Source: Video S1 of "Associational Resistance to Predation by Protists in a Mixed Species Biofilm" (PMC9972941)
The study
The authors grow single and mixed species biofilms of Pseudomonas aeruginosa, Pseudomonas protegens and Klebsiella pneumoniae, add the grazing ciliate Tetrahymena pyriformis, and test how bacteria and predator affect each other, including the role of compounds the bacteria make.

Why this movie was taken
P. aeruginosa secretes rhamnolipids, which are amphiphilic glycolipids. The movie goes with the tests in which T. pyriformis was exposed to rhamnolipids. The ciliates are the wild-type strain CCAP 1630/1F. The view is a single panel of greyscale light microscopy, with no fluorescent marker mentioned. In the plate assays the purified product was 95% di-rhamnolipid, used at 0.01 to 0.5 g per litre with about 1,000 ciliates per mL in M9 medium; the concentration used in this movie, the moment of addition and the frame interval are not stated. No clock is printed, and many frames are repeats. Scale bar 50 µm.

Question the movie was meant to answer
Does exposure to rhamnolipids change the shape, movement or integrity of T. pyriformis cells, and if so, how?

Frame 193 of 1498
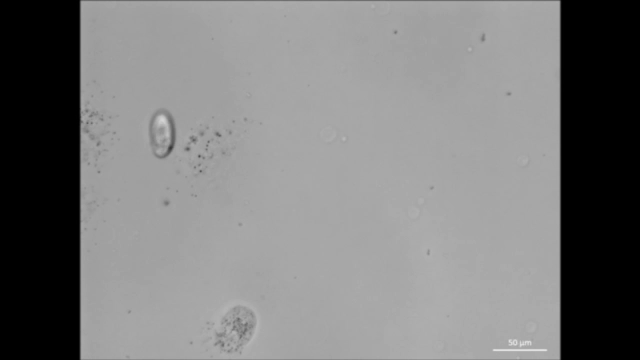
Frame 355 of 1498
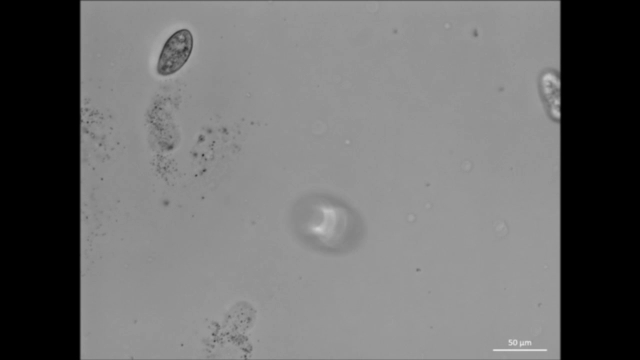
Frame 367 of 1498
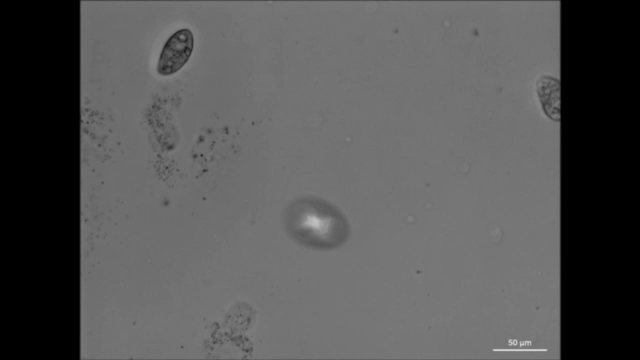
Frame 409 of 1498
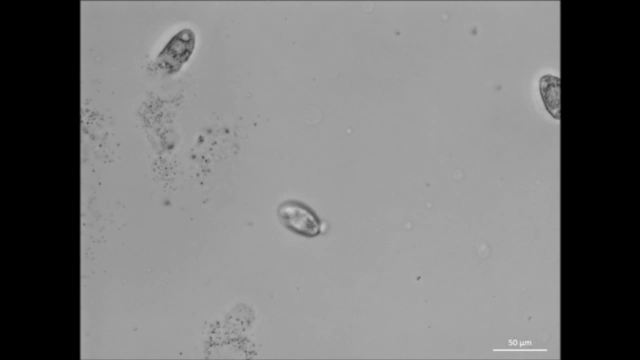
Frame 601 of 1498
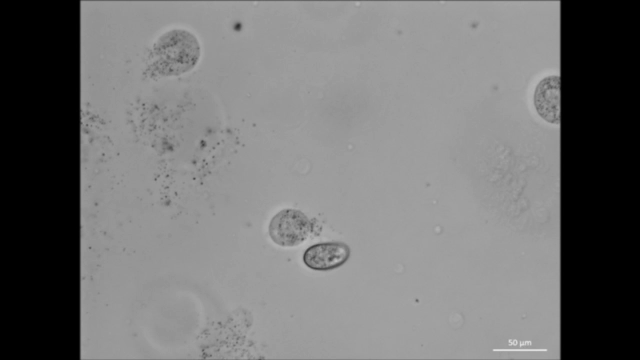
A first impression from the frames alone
Cells that breach while still elongated open at a pole, in two cases opposite a clear compartment. The second, third and central cells all breach at one end of the long axis, never on the flank; cells that have already become round open on a flank or at an unassignable site. In the third cell (367-428) and the central cell (about 514) a clear compartment lies at the end opposite the leak. If it is the contractile vacuole, which sits near the posterior in Tetrahymena, both leaks are anterior, near the oral apparatus, whose membrane differs from the alveolus-backed body surface. The oral region could then be the weak point for rhamnolipids, or where a feeding cell takes in most of them. Pole breach is seen; the pole's identity is inference from few cells, and the third cell's swimming direction argues the other way.

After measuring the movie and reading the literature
Some dying ciliates open first at one end
In one movie, four ciliates exposed to a bacterial soap-like compound first leaked near one end of the cell, and five others that had first swollen opened at scattered places, but the movie does not show whether the leaking end is the mouth end or the tail end.

The decisive tests cannot be run here: nothing marks the mouth end, no cells had feeding blocked, and there is no untreated or second movie. The claim that rhamnolipids break Tetrahymena pyriformis at the mouth is therefore undecided, and part of the evidence points the other way.

What is seen is narrower. Rhamnolipids are detergent-like molecules secreted by Pseudomonas aeruginosa. In this movie all 3 of 3 named cells, and 4 of 4 cells that leaked before rounding up, first released granules near one end of the long axis: medians of 3, 19, 12 and 7 degrees for the second, third, central and first cells. Two of these are weak. The first cell, overlooked by the first reader, is nearly round in projection; the central cell is out of focus and its angle spreads from 5 to 54 degrees over analysis settings. Five cells that had rounded opened 23 to 79 degrees from their earlier axis. Four against five gives p = 0.016, but keeping only the three round cells with a sound earlier axis gives 0.057, or 0.10 without the first cell. The pattern was also chosen after viewing.

In the two early cells that can be measured, area did not rise before the leak: 1237 to 1245 px in the third cell, 650 to 612 in the first. Four later cells grew 1.5 to 1.7 fold before opening. Two separate courses of death are an inference from these few cells.

Polarity remains open. The contractile vacuole is posterior in Tetrahymena, and the third cell has a clear compartment opposite the leak that enlarges but is never seen to empty. The central cell shows one only after leaking. Clear spots also lie at the leaking end of the third cell and at both ends of cell J. Both the third and central cells last moved toward the compartment, which would make the leaking end the rear, where the cytoproct and vacuole pores also interrupt the cortex. The second cell later opens nearly opposite its first leak. Curvature, contact with glass or debris, and luck are live rivals.

The paper reports swelling, lysis and rupture but, in the passages, supplement and Figs. 1, 2, 5, 6 and S2 examined, no leak site. Besides it, the nearest paper, on Vibrio vulnificus supernatant, describes leaking T. pyriformis without a site. Eight searches found no map of first leaks. What remains new is the site in four cells and absent prior swelling in two.

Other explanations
(a) Mouth-end weak point (the reader's reading), about 18%. For: the compartment opposite the leak in C and, after the leak, D; Tetrahymena has one posterior contractile vacuole (PMC6813674). Against: no emptying pulse; clear spots at both ends in C and J; C last moves toward the compartment end and D drifts that way while coming into focus (x 327 to 302, frames 355-391), so the leaking end would be the rear. C's leak end is slightly narrower (19-21 vs 22 px), but in F the compartment end is the narrow one, so taper does not settle polarity.
(b) Tail-end weak point (cytoproct and vacuole pores), about 18%. For: motion of C and D. Against: compartment position; cells were settling and swimming can reverse.
(c) Curvature at either end, about 24%. For: needs no polarity and explains loss of the bias after rounding. B opens again at the upper left at about 310-322, nearly opposite its first leak, which shows the first leak end is not the only weak place. Against: A leaked near the axis end while nearly round.
(d) Local contact with glass or debris, about 15%. For: B, C and D open soon after coming into focus; B and C lie beside debris. Against: J landed beside debris and did not open at an end.
(e) Chance and selection after viewing, about 25%. For: 4 cells, p up to 0.10 under the strict comparison.

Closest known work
Nearest: PMC9972941 (opened), the same movie: reports swelling, lysis and membrane rupture. Left as new: only the first-leak site in 4 cells and the lack of swelling before the leak in 2.
Next: PMC8788688 (opened): T. pyriformis in acidic Vibrio vulnificus supernatant stop, sink, appear to leak cytoplasm after 1 h and lyse by 2 h. Same ciliate, leak then lysis; different agent, no leak site in the passages read.
PMC7290292 (opened): cobra cytotoxins kill T. pyriformis; no leak site in the passages read.
PMC12872930 (opened): proposes toxin action from food vacuoles before lysis; bears on the feeding-uptake idea, no leak site.
PMC11452062 (opened): Pseudomonas lipopeptide surfactant against ciliates; no leak site.
PMC6813674 (opened): anatomy only; cytoproct and vacuole pores posterior, alveoli and epiplasm under the membrane.
PMC4542665 (not opened): lipopeptides against an amoeba.
Eight searches found no map of first rupture sites. They cover titles and abstracts of open papers only, so older ciliate work may be missed.

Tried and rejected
Results against the reading: with G, J and K only, the early-late difference is p = 0.057, or 0.10 without A; the D angle spreads over 5-54 degrees across settings. Taper as polarity marker: 1-3 px in B and C, and conflicting in F. Swimming direction: few pictures, cells sinking, and it points against the mouth end. Vacuole pulse: none found in C or D; the tracker in a check failed, the fixed window in a check worked for C. A hidden pole in rounded cells: E (23) and perhaps K (34) fit, M does not clearly, J (70) and G (79) do not. No-swelling test for B and D: not possible because of focus. Cell I: bad outline. Late cells at lower left arrive round, so no axis. Frame repeats and flicker do not make the leaks; released material persists over many pictures.

